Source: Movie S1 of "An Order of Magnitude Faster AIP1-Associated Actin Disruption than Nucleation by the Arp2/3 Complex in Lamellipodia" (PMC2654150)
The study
The authors use live fluorescence imaging, including single-molecule speckle microscopy, to follow AIP1 (actin interacting protein 1), a protein that works with cofilin on actin filaments, in XTC cells, a Xenopus fibroblast line. They ask how often and where AIP1 associates with the actin network in lamellipodia, the thin protrusions at the cell edge.

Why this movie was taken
It is part of the basic check of the probes. A live XTC cell expresses two forms of Xenopus AIP1 together: mPlum-AIP1, tagged at the N-terminus (red), and AIP1-EGFP, tagged at the C-terminus (green). The view is a single merged panel, in which overlapping red and green appear yellow. In this set of experiments, cells spread on poly-L-lysine-coated glass without serum and are imaged at 21–23°C. No drug or other treatment is mentioned for this movie. The printed clock, in seconds, runs from 0 to 285 over 20 frames, about 15 s apart. Scale bar 10 µm.

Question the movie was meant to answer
Where in a living cell is each of the two AIP1 probes found over time, and how do their distributions compare?

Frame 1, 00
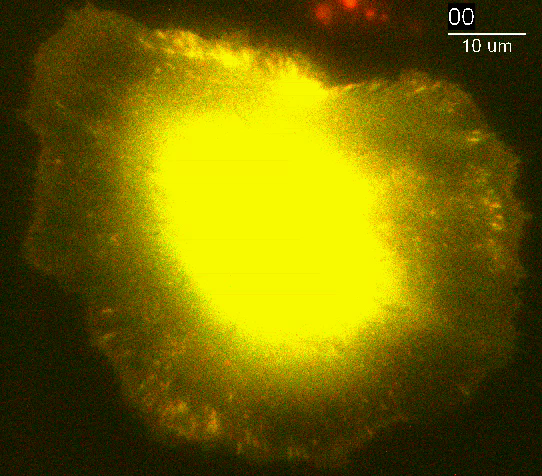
AIP1 works with cofilin to take actin filaments apart. In general, cofilin binds older, ADP-containing filaments and severs them, and AIP1 speeds this disassembly, returning subunits for new assembly at the cell edge. This fibroblast carries two AIP1 probes, mPlum on the N-terminus and EGFP on the C-terminus. If a tag blocked actin or cofilin binding, or misdirected the protein, the two should part company; if both report AIP1 faithfully, they should share the same sites.

The cell is already well spread, with a thick body ringed by a thin, irregular lamellar sheet. Both probes fill the body, where the signal is saturated, so the thick cytoplasm probably holds a large soluble pool, but the two cannot be compared there. In the thin sheet, AIP1 forms a dim haze right out to the margin, with no continuous bright rim. It is concentrated in short streaks a few micrometres or less inside the edge, and in a dense, streaky band along one stretch of margin beside the concave notch. Most streaks carry both tags, within the pixel noise. They are probably actin-rich bundles, adhesion-associated structures or small folds; without an actin marker, local thickness could also contribute, particularly in the dense band.

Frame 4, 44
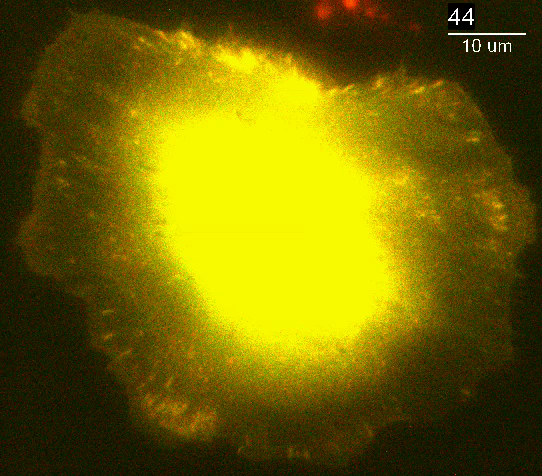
The cell is remodelling its edge locally, and both AIP1 probes follow the same pattern as it does so. Beside the cluster of streaks on the notch's far side, the thin sheet pushes out by roughly 1–2 µm into a smooth lobe, while the edge beside the isolated pair of streaks draws back by about 1 µm. The broad corner at the far end of the dense band also withdraws, by somewhat less. Actin polymerisation probably drives the lobe outward. AIP1 fills it as a dim haze carrying both tags, still without a bright rim.

The streaks behave differently from the edge. The isolated pair stays in place as both members dim, the outer one almost to the haze, and the cluster behind the lobe persists as the sheet advances past it. In these cells actin flows inward at about 1–3 µm/min (PMC10733299, PMC9252579), so structures carried by it should have shifted by 1–2 µm. The streaks therefore mark fixed sites, probably anchored bundles, rather than passing folds. The filaments need not be still: actin flows across adhesions in these cells (PMC10733299), and single AIP1 molecules in this study's speckle movie mostly last only seconds, so a steady streak may be constantly re-supplied. Streaks along the margin beside the notch become more distinct, suggesting bundling or AIP1 recruitment, though focus could contribute. Neither tag visibly separates from the other.

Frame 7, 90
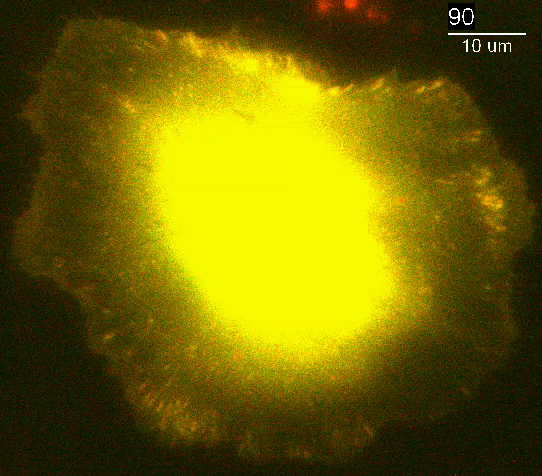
AIP1 is redistributing among the streaks while the cell protrudes on its other side. The lobe opposite the notch-side one advances by about 1 µm, whereas the notch-side lobe reaches its greatest extent near 59 s and then only broadens toward the corner. Behind it, the peripheral cluster starts to brighten in both tags by about 75 s, is still brightening at 90 s, and builds new streaks toward the corner. Meanwhile, patches nearer the body fade, as do small streaks along the opposite margin, and the dense band beside the notch begins to thin, so this is not a uniform rise in signal. Peripheral actin bundles are probably assembling or thickening as older ones dissolve; changing AIP1 binding or local focus could also contribute. Brighter AIP1 need not mean faster disassembly, because it may simply track more filaments.

The cluster still does not drift inward, supporting a fixed site. In the isolated pair, the outer streak is back by 59 s, so its earlier fading was only transient.

The tags still match at most streaks. One small spot near the body is richer in mPlum from 59 s and clearest at 90 s, and a second lies at the body's rim on the side away from the notch. They could be vesicles, since red proteins such as mCherry resist acid quenching in lysosomes (PMC3931630), rather than actin-bound AIP1.

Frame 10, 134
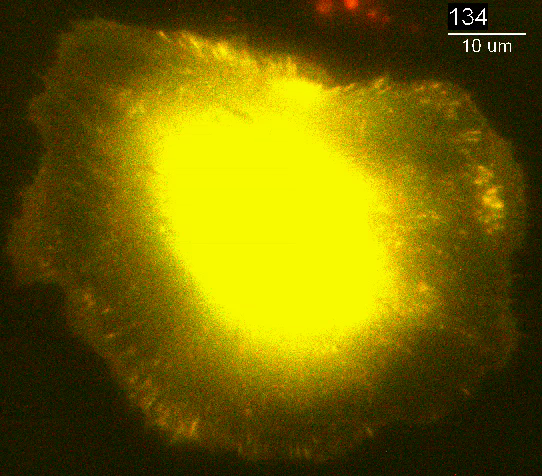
The cell is shifting its protrusion sideways along the margin. The sheet beside the isolated pair of streaks advances by roughly 1.5 µm, while the tip of the earlier lobe withdraws by about 1 µm, flattening the outline. The largest advance is on the opposite side: in the recess flanking the opposite lobe, the sheet pushes out by about 2.5 µm, nearly all after 90 s, and the opposite lobe itself gains almost another 1 µm. Actin assembly probably outpaces retrograde flow at these sites but no longer does at the old tip. The new sheet carries both AIP1 tags as a dim haze, still without a bright rim, and in the recess a small AIP1 patch is already appearing behind the new edge.

The pair and the neighbouring cluster stay put while the edge moves in opposite directions past them, which strengthens the case for anchored sites, and the cluster keeps brightening to about 120 s. Small AIP1 streaks also multiply inside the margin nearer the notch, and patches between the cluster and body brighten again, so the fading there was not lasting. By contrast, the brightest part of the dense band beside the notch dissolves into finer streaks. Local actin bundling probably recruits AIP1 where it rises, though focus could contribute.

Both tags still share most streaks and patches. The mPlum-rich spot near the body weakens but barely moves, so its identity remains unclear.

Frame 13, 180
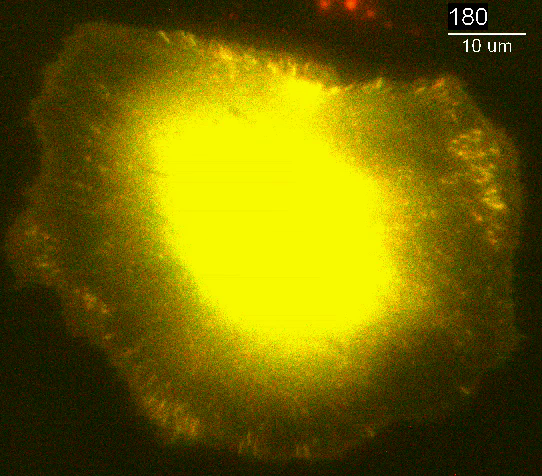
The cell is extending its field of AIP1-rich structures behind margins that have recently advanced. The isolated pair expands, first faintly at 149 s and clearly by 164 s, into an arc of short streaks that reaches about 2 µm farther inward and bridges the gap to the cluster by 180 s. Meanwhile the cluster's brightest streaks thin and dim, and weaker ones extend along its far end. The opposite side does the same: its edge stays extended and nearly still, the patch in the recess grows into a row of streaks, and new streaks appear in the opposite lobe from about 164 s.

Actin bundles, perhaps linked to new adhesions, are probably assembling beneath the freshly extended sheet. At all three sites the streaks appear or build up after the edge advanced, so they follow protrusion rather than lead it. The pair's outer part stays in place as streaks are added, so the arc is not simply drifting inward, although 15 s sampling cannot exclude some flow. The corner nearer the notch pushes out by roughly 1 µm, still without a bright AIP1 rim.

The arc forms in both tags together, supporting a shared binding site. One corner streak leans toward mPlum, possibly from noise or movement between exposures.

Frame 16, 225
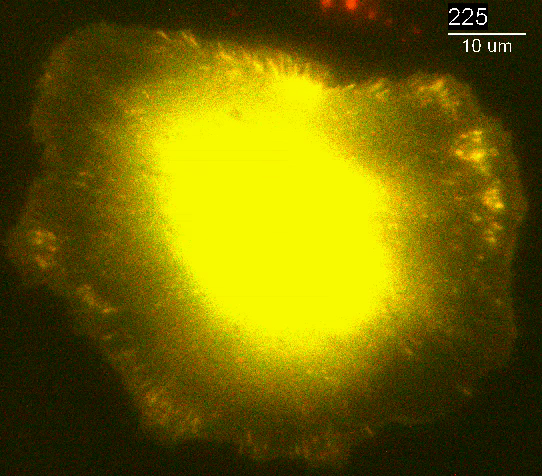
The cell is consolidating its scattered AIP1 structures into fewer, denser patches. The arc's side nearest the cluster brightens first, forming a nearly continuous line by 195 s, then thickens into a compact patch through 225 s. The weaker streaks that bridged arc and cluster fade over the same period, so that link was short-lived. The cluster also becomes more compact and brighter, and the corner streaks nearer the notch begin to gather. Streaks in the opposite lobe form a similar group and keep brightening; its outer part moves inward by about 1 µm in 45 s while its lower part shifts much less, so the two draw together.

Actin bundles are probably thickening or merging at some sites while neighbouring ones disassemble. The inward shift in the opposite lobe matches the actin flow reported for these cells, about 20 nm/s (PMC10733299), so streaks there may be carried by the network; myosin contraction could also draw them together, but it is not labelled here. The arc moves only a few tenths of a micrometre while the edge beside it draws back by up to about 1 µm and the edge toward the corner advances by about as much, so patch growth does not simply track protrusion. In the recess beside the opposite lobe, the sheet retracts by about 1.5 µm and the AIP1 row behind it, brightest at 195 s, begins to fade.

Both tags accumulate together in the brightening patches, indicating that they join the same structures over time.

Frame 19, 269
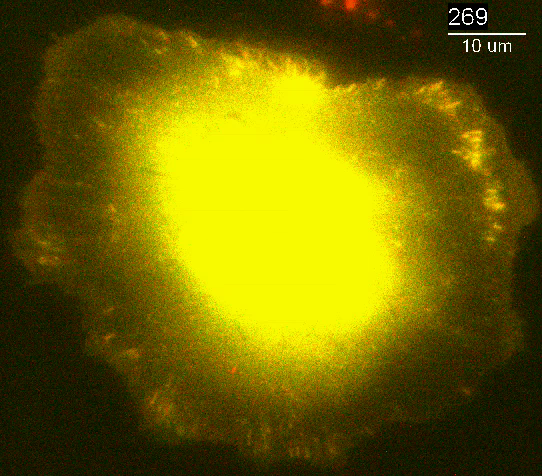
The cell is extending the lobe beside the cluster again, but its AIP1-rich structures do not move with the edge. The lobe advances steadily by about 1.5–2 µm, probably by actin assembly, while the edge beside the arc draws back by up to about 0.4 µm. The cluster holds its place and is left farther behind the margin. The new sheet contains both tags as haze with no bright rim, so AIP1 shows no detectable extra enrichment where filaments are probably being added.

The arc continues to reorganise: AIP1 fills the gap between its two bright parts, forming a column along the margin by 254 s, while its inner end thins. The corner streaks nearer the notch thicken into a third bright patch, rising by about half. On the opposite side the trend is loss. In the recess, the AIP1 row almost disappears by 254 s as the sheet there retracts fully, leaving a few streaks in place. In the opposite lobe the edge also begins to withdraw, and the group dims by about a third but remains visible. Short streaks along the margin beyond the recess brighten instead. Anchored actin bundles are probably being remodelled each at its own pace, with dismantling favoured where the sheet withdraws.

The tags still share these structures. The mobile mPlum-rich spot at the body's rim, present throughout, is now at its clearest and is an exception, possibly a vesicle.

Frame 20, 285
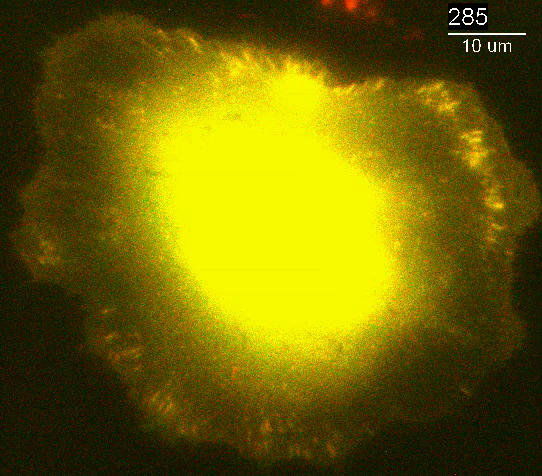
The cell remodels its AIP1-rich structures in place while its edge moves little. The lobe tip, which lies at the limit of the field, gains at most a few tenths of a micrometre, so its advance has slowed, although the flank away from the corner still gains about 0.7 µm; the opposite lobe withdraws by about 0.4 µm. In the arc, the thin spur pointing toward the body nearly disappears, and the brightest part dims and broadens. Nearer the notch, the corner patch continues to fill in, and short streaks become more distinct along the opposite lower margin. Actin bundles are probably dissolving at some anchored sites and assembling at others, although focus could affect faint streaks.

Both tags follow most of these gains and losses, and the thin sheet still has no bright AIP1 rim. Across the movie, the two probes share the same haze and streaks, suggesting that tag position does not grossly redirect AIP1. The rare mPlum-rich spots argue against mPlum leaking into the EGFP channel, but not against the reverse. The saturated body cannot be compared, and shared location does not prove normal activity.

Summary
AIP1 works with cofilin to disassemble actin filaments, which in general returns subunits for new assembly at the cell edge. In this spread fibroblast, both AIP1 probes saturate the thick body, form a dim haze across the thin sheet, and concentrate in short streaks behind the margin and in a dense band beside the notch, whose brightest part dissolves into finer streaks between about 75 and 134 s. The edge remodels locally: one lobe advances by 44–59 s, withdraws, and extends again after 210 s, while on the opposite side a second lobe gains about 2.5 µm by 164 s and the recess beside it about 2.5 µm by 134 s, before both retract. AIP1 streaks tend to build up behind sheets that have already advanced. The first lobe's cluster brightens from about 75 to 120 s. An isolated pair grows into an arc between 149 and 180 s, condenses by 225 s, and fills into a column by 254 s. The recess group appears near 134 s, peaks at 195 s, and is nearly gone by 254–269 s as its sheet retracts. Most streaks stay in place as the edge moves past, so they are probably anchored actin bundles being assembled and dismantled, though neither actin nor disassembly is seen directly.

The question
The movie answers this partly. Both probes occupy the same haze and streaks and mostly gain or lose signal together, most clearly in the arc at 180, 225 and 285 s and the cluster at 90 s. Neither shows a continuous bright rim at the edge. Tag position therefore does not grossly redirect AIP1. The saturated body cannot be compared, and a merged view with pixel noise hides modest differences in ratio. Rare mPlum-rich spots show that mPlum does not simply leak into the EGFP channel, but they do not exclude EGFP leaking into the mPlum channel, so single-probe controls are needed. Shared location does not prove normal activity, and single-molecule association rates cannot be read here.

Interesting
1. AIP1 groups form after a sheet has extended, at the arc, the recess and the opposite lobe, and the recess group disappears as its sheet retracts. They may mark adhesion-linked bundles that form under new sheet and are dismantled on withdrawal. I am fairly confident of the order at these three sites, less so about adhesion, because the coat is poly-L-lysine without added integrin ligand. The notch-side lobe's second extension gains no new streaks by 285 s. Image AIP1 with actin and paxillin or vinculin, and use TIRF to separate enrichment from thickness.

2. Most streaks are fixed, but the outer part of the opposite lobe's group moves inward by about 1.4 µm between 180 and 254 s, near the actin flow of about 20 nm/s reported for these cells (PMC10733299). The group dims by about a third by 269 s. It could be bundles carried by the network, contracting bundles, a podosome-like rosette or ventral folds; I am unsure which. Test with actin speckles, cortactin and myosin II markers, z-stacks, and a myosin inhibitor that is not inactivated by the imaging light, such as para-nitroblebbistatin.

3. A few small spots near the body are richer in mPlum: one clearest at 75–105 s, and a mobile one present nearly throughout, clearest at 269 s. They may be lysosomes retaining mPlum after EGFP is quenched or degraded, or a cleaved tag, as other red proteins can do (PMC3931630). They recur too often to be noise, but confidence in their identity is low and autofluorescence remains possible. Test with a lysosomal marker, swapped tags and untransfected cells.

